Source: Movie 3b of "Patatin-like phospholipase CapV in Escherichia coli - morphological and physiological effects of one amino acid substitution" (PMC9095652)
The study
The authors overexpress CapV, or a variant with one amino acid changed (CapV Q329R), from an arabinose-inducible plasmid in E. coli K-12 MG1655, and test effects on cell shape, swimming and other traits.

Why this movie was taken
To look at live cells in liquid TB medium (37 °C culture) after induction. Probably CapV Q329R, either 22 h after induction with 0.2% L-arabinose (S2b) or 6 h with 0.1% (S1f). Single panel, no fluorescent marker; thin dark lines are presumably bacteria. No clock, scale bar or frame interval is given. Dark, tilted borders suggest a monitor was filmed, so shifts of the whole picture may be camera movement.

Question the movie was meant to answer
What do the cells look like at this time after induction, and do any of them move by themselves?

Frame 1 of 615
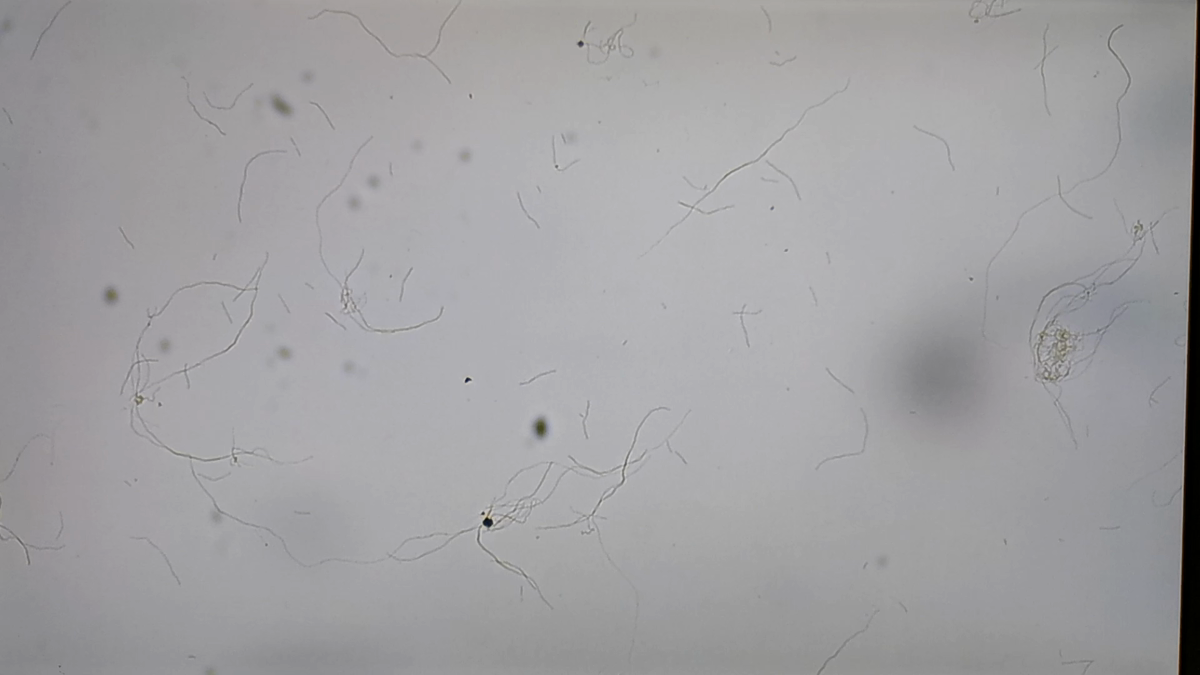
These are *Escherichia coli* K-12 cells in liquid medium, many of which appear to have kept elongating without separating. Normally the rod lengthens by inserting new wall along its sides, then an FtsZ ring, kept to midcell by the Min system and nucleoid occlusion, builds a septum and releases two daughters a few micrometres long. If septation fails while elongation continues, the cell becomes a filament. Arabinose switches on the plasmid promoter, and here it probably drives CapV Q329R, a variant of a phospholipase that in phage-defence systems is activated by a cyclic dinucleotide (PMC12802263). The movie asks what shape the cells take after induction and whether they swim, which depends on flagella turned by the proton motive force.

The population is very uneven: short rods lie among gently bent filaments many times their length, so the block on division is probably incomplete or began at different times. The longest strands run together side by side and converge on knots and dense clumps; their apparent branches are more likely overlapping or adhering cells than true branching. Septa cannot be resolved, so chains of unseparated cells remain possible. The filaments are smoothly curved and intact, without obvious widespread lysis, but one frame cannot show whether those curves are bends or built into the wall, nor reveal motility.

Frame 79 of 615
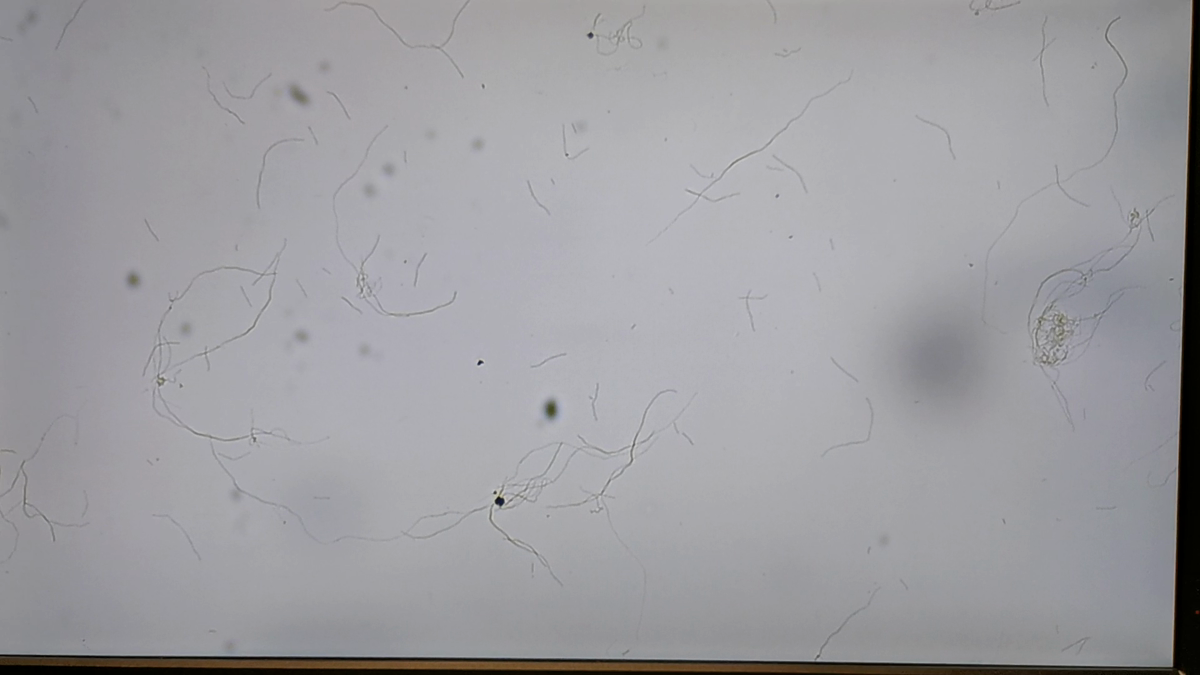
The cells do not swim, but they fall into two groups: most hold their places, while about a dozen loose cells are carried slowly the same way. Once the camera's own movement is removed, the long looped filaments, knots and most short rods stay put. Scattered among them, short fragments, the lone rod and bent filament near the large out-of-focus spot, and the rod beside the looped chains have all shifted by about two-thirds of the shortest cells' length.

Cells from the tiniest fragment to the bent filament move almost equally far and in parallel, without aligning to the direction of travel, so weak flow of the medium is the likeliest cause. A medium-length filament that nearly touched a long strand in the middle of the field has been carried clear of it, so that apparent branch was probably just contact. If playback is near video rate, this is under three seconds; a typical swimmer at about 20 µm/s would cross many short-cell lengths. In other work, division-blocked filaments can still swim using flagella along the whole body, so length alone need not explain the passivity. For the held cells, adhesion, entanglement and motor failure remain possible.

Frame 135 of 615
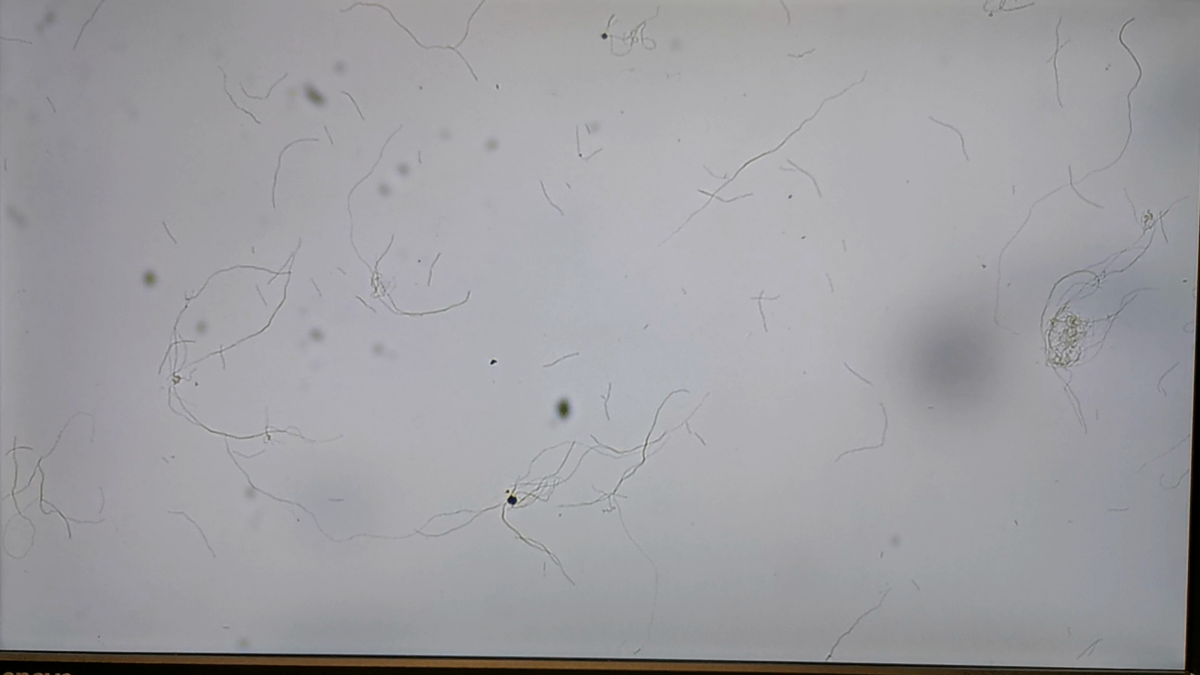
The loose cells keep drifting together while the rest of the population stays fixed, and none swims. Short fragments in every part of the field, the lone rod and bent filament near the large out-of-focus spot, and the rod beside the looped chains have each moved on by about half the shortest cells' length in the shared direction. The lone rod and bent filament travel without appreciably changing angle or curvature, as long passive bodies should in a smooth, slow flow.

The short rods are the most informative. A free rod a few micrometres long should turn visibly by Brownian motion within seconds, even with stopped flagella. The shortest drifting cells do waver in angle, whereas many short rods of similar length elsewhere neither move nor turn. That contrast favours adhesion to the glass for the still ones. A cell attached at one point with working motors would often spin, and none visibly does. One drifting fragment has now slid onto a stationary curved cell without being stopped by it, so it probably travels at a different height.

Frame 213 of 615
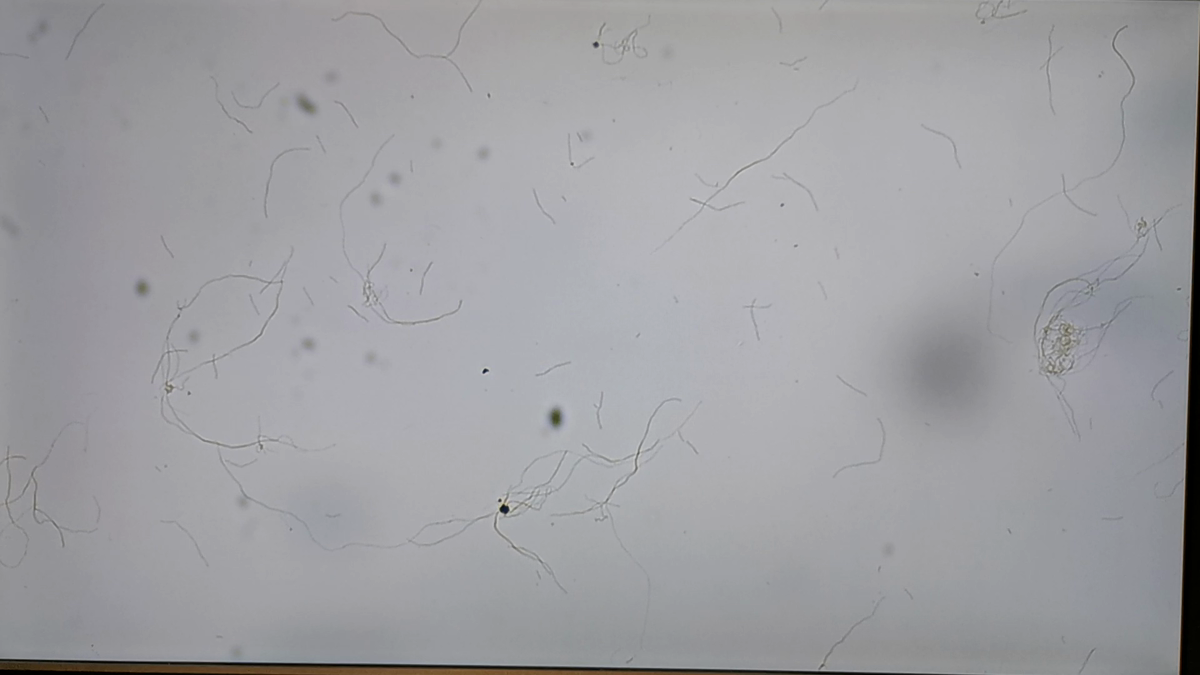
One drifting cell has now been caught by an end. The lone rod near the large out-of-focus spot was moving with the others, but its leading end has stopped, while its trailing end still creeps forward, so the rod has begun to turn slowly about that point. This is probably a chance adhesion at one pole, through fimbriae or other surface contacts, although settling onto something unseen is possible.

The remaining loose cells continue in the same direction, by about three-quarters of the shortest cells' length. The bent filament passes on with its curve unchanged, and the rod beside the looped chains keeps approaching them. A new filament tip enters at the edge of the view, carried the same way. Near the opposite edge, the free end of a strand has bent gently downstream, while its attached part holds.

All this fits passive cells in weak flow: nothing darts, tumbles or reverses. Because these cells are not stuck, adhesion cannot explain why they fail to swim, so missing or unpowered flagella become more likely for them. For the anchored filaments and dense clump, which keep their crossings, stillness remains ambiguous.

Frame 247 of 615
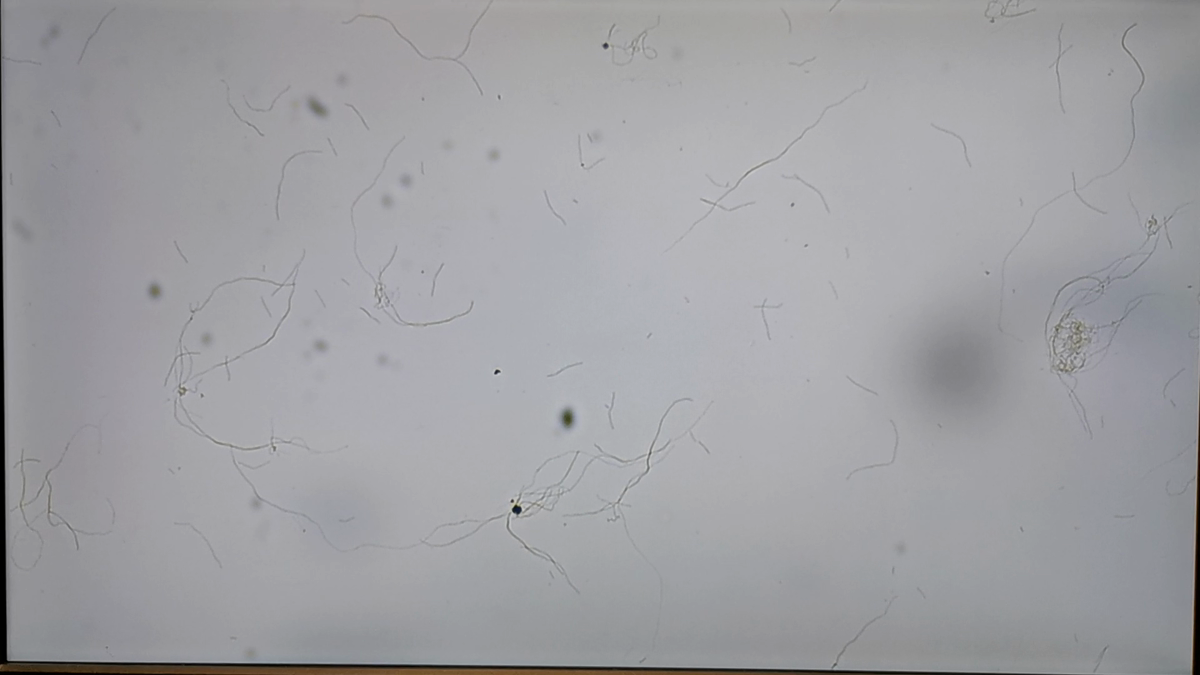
The loose cells go on drifting in step and none swims. In this short interval, about a second at video rate, they advance by roughly a third of the shortest cells' length, in the same direction as before and among short rods that stay exactly in place. The lone rod near the large out-of-focus spot lags behind the rest because its leading end remains caught; it turns by a further few degrees about that end.

The interval is long enough to reveal a run or tumble but far too short to detect growth or division. The anchored strands leaving the dense clump hold their shape, with no flagella-like sweeping. The filaments remain slender and show no obvious bulging, which suggests that side-wall growth stayed ordered while division failed, probably under MreB-guided synthesis. The clump's rounded texture is probably overlapping loops, although swollen or dying cells could look similar at this resolution.

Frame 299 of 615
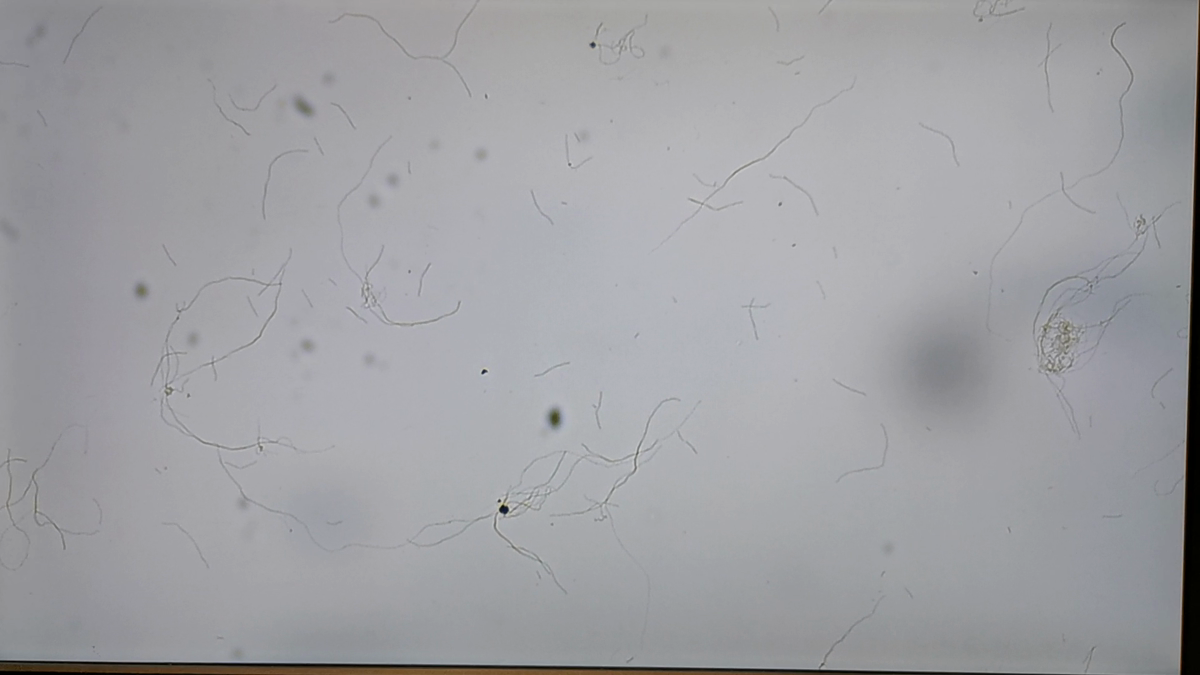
The loose cells continue their slow, shared drift, and the lone rod near the large out-of-focus spot swings about 5 degrees around its caught end. The bent filament beside it moves on past, so the distance between them grows. Held rods and filaments keep their places, and no cell runs, tumbles or spins.

The bent filament's steady shape is informative. It drifts freely, yet neither straightens nor writhes, so its curve cannot be maintained by attachment to the glass and is probably set in its wall. In other work, non-growing filamentous *E. coli* bent by flow recover their earlier shape when the force is removed, whereas growing ones keep part of the bend because they remodel their wall under load (PMC3879274). The curves of the anchored filaments could have the same origin or be held by contacts. The dense clump also keeps its open, looped texture, with strands neither joining nor escaping.

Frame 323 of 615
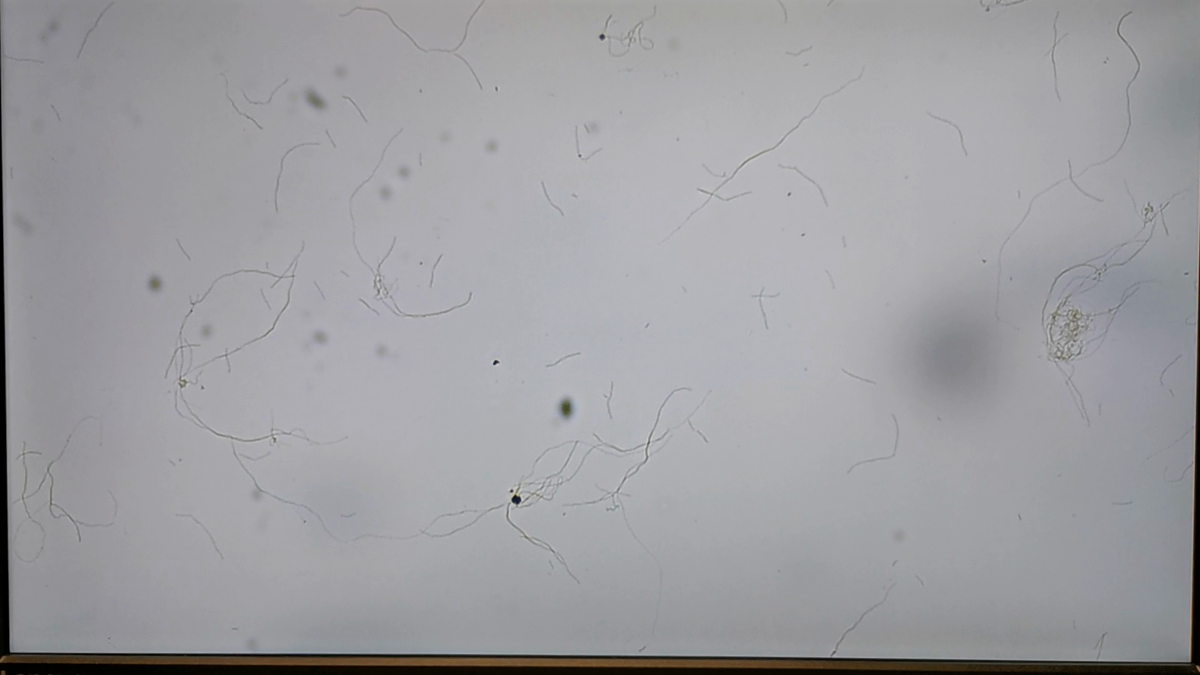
The loose cells advance only slightly in this brief step, in the same direction as before, and none swims. The lone rod near the large out-of-focus spot turns another two or three degrees about its caught end, while filaments, tangles and anchored short rods keep their contacts and angles. At video rate this is under a second, enough for a fast run to show but too short for visible growth or septation.

The filaments' stiffness limits what their stillness can tell us. In other work, the *E. coli* wall, stretched by turgor, is so rigid that thermal motion barely bends even a long cell, and the drifting bent filament fits this by holding its curve while free. A lack of writhing therefore does not prove attachment. What distinguishes attached filaments here is that they stay put while loose cells are carried past them. Holding a curve does not by itself show that a cell is alive.

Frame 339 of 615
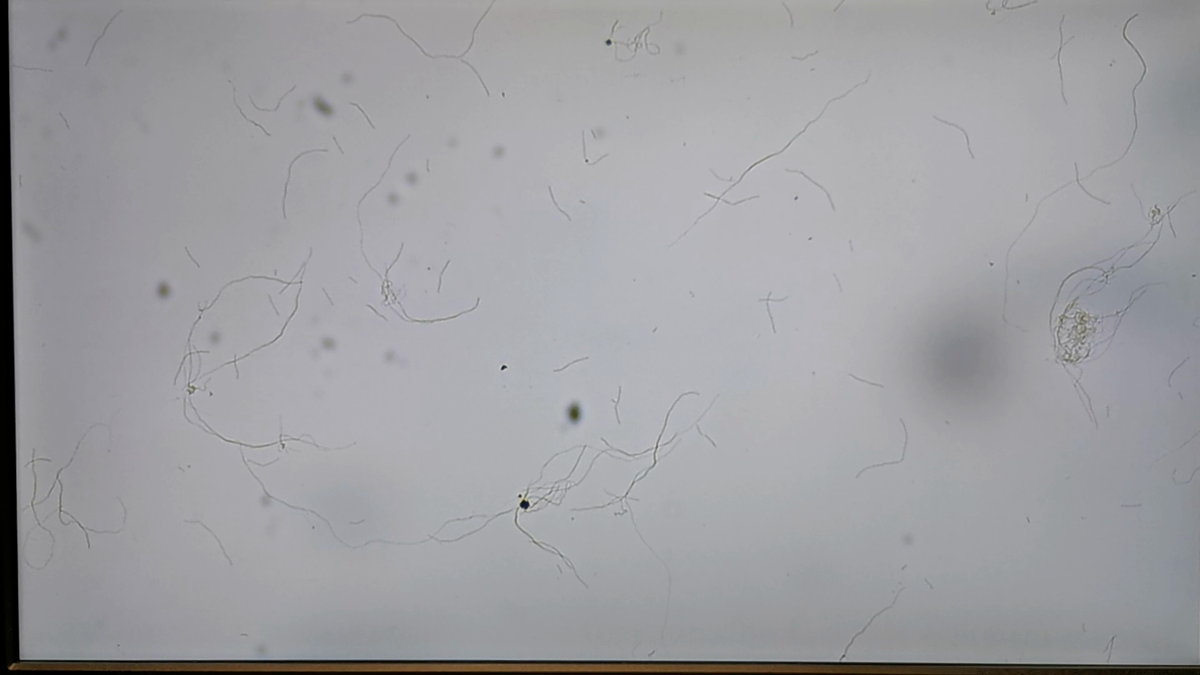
A cell that looked like a branch has just come free. Near one edge of the view, a filament trailing from a Y-shaped junction now shows a narrow gap between its end and the long strand it touched. Its end had been sliding along that strand before the gap opened, so the junction was probably a contact between two cells rather than true branching. Elsewhere the loose cells drift on slightly, the lone rod keeps turning slowly about its caught end, and no cell swims.

At video rate this is only about half a second, too short for growth or division. Length helps to separate free cells from stuck ones, because rotational diffusion falls roughly with the cube of length. The shortest drifting cells have so far wavered by tens of degrees, while drifting filaments have kept their angle. Anchored rods as short as the wavering ones have stayed within a few degrees, so they are probably adhering to the glass rather than merely resting near it.

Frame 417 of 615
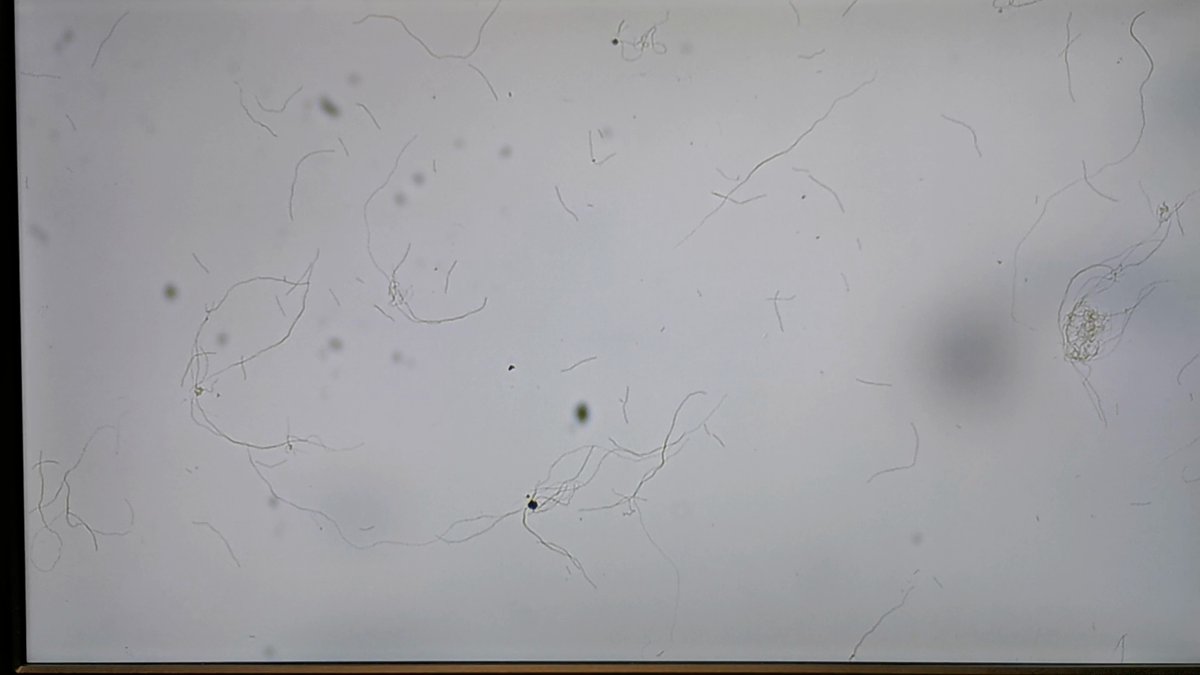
The loose cells are carried on by more than half the shortest cells' length, and the lone rod near the large out-of-focus spot swings faster, by about 11 degrees, around its caught end. As it turns broadside to the drift, the flow should push on it with greater leverage, which fits the quicker turn without any motor. The bent filament beside it slips on with its curve unchanged.

Contacts also change. The filament freed at the Y-shaped junction now lies well clear of its former partner. Another, which had been sliding past a stationary fragment, has also parted from it. A tiny cell drifting toward the looped filaments has reached the upper strand of the loop and overlaps it.

The growing observation time rules out a simple pause. In other work, swimming *E. coli* run for about a second and tumble for roughly a tenth of one. If this is near video rate, the movie so far covers about fourteen seconds, so active, free cells should have resumed swimming. The drifting cells therefore probably lack working or powered flagella; the held cells are probably attached, whatever the state of their motors.

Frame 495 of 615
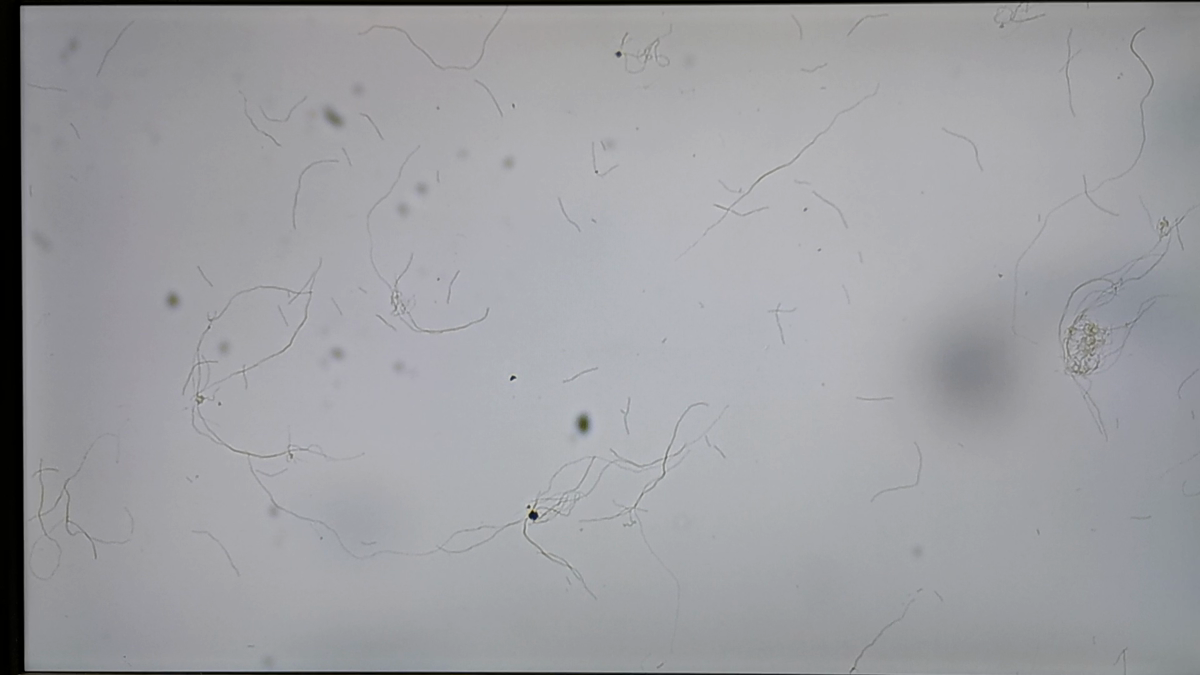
A tiny loose cell has crossed the loop of filaments. It overlapped the loop's upper strand, and now lies on the inner side, having passed over or under the strand without being trapped. The strand itself did not move, so the loop is held near one surface while some cells drift at another height. The other loose cells keep moving the same way, including the bent filament with its unchanged curve, and the lone rod turns about 10 degrees more around its caught end. No cell runs, wriggles or spins.

At video rate, this adds two to three seconds. Motor loss could reflect lower flagellar gene expression, which in other work falls as *E. coli* enters stationary phase, and would fit a 22 h culture if that is the sample. Type 1 fimbriae, which help *E. coli* grip surfaces, could hold the anchored cells, whether or not their motors work. Neither is visible here, so the cause remains open.

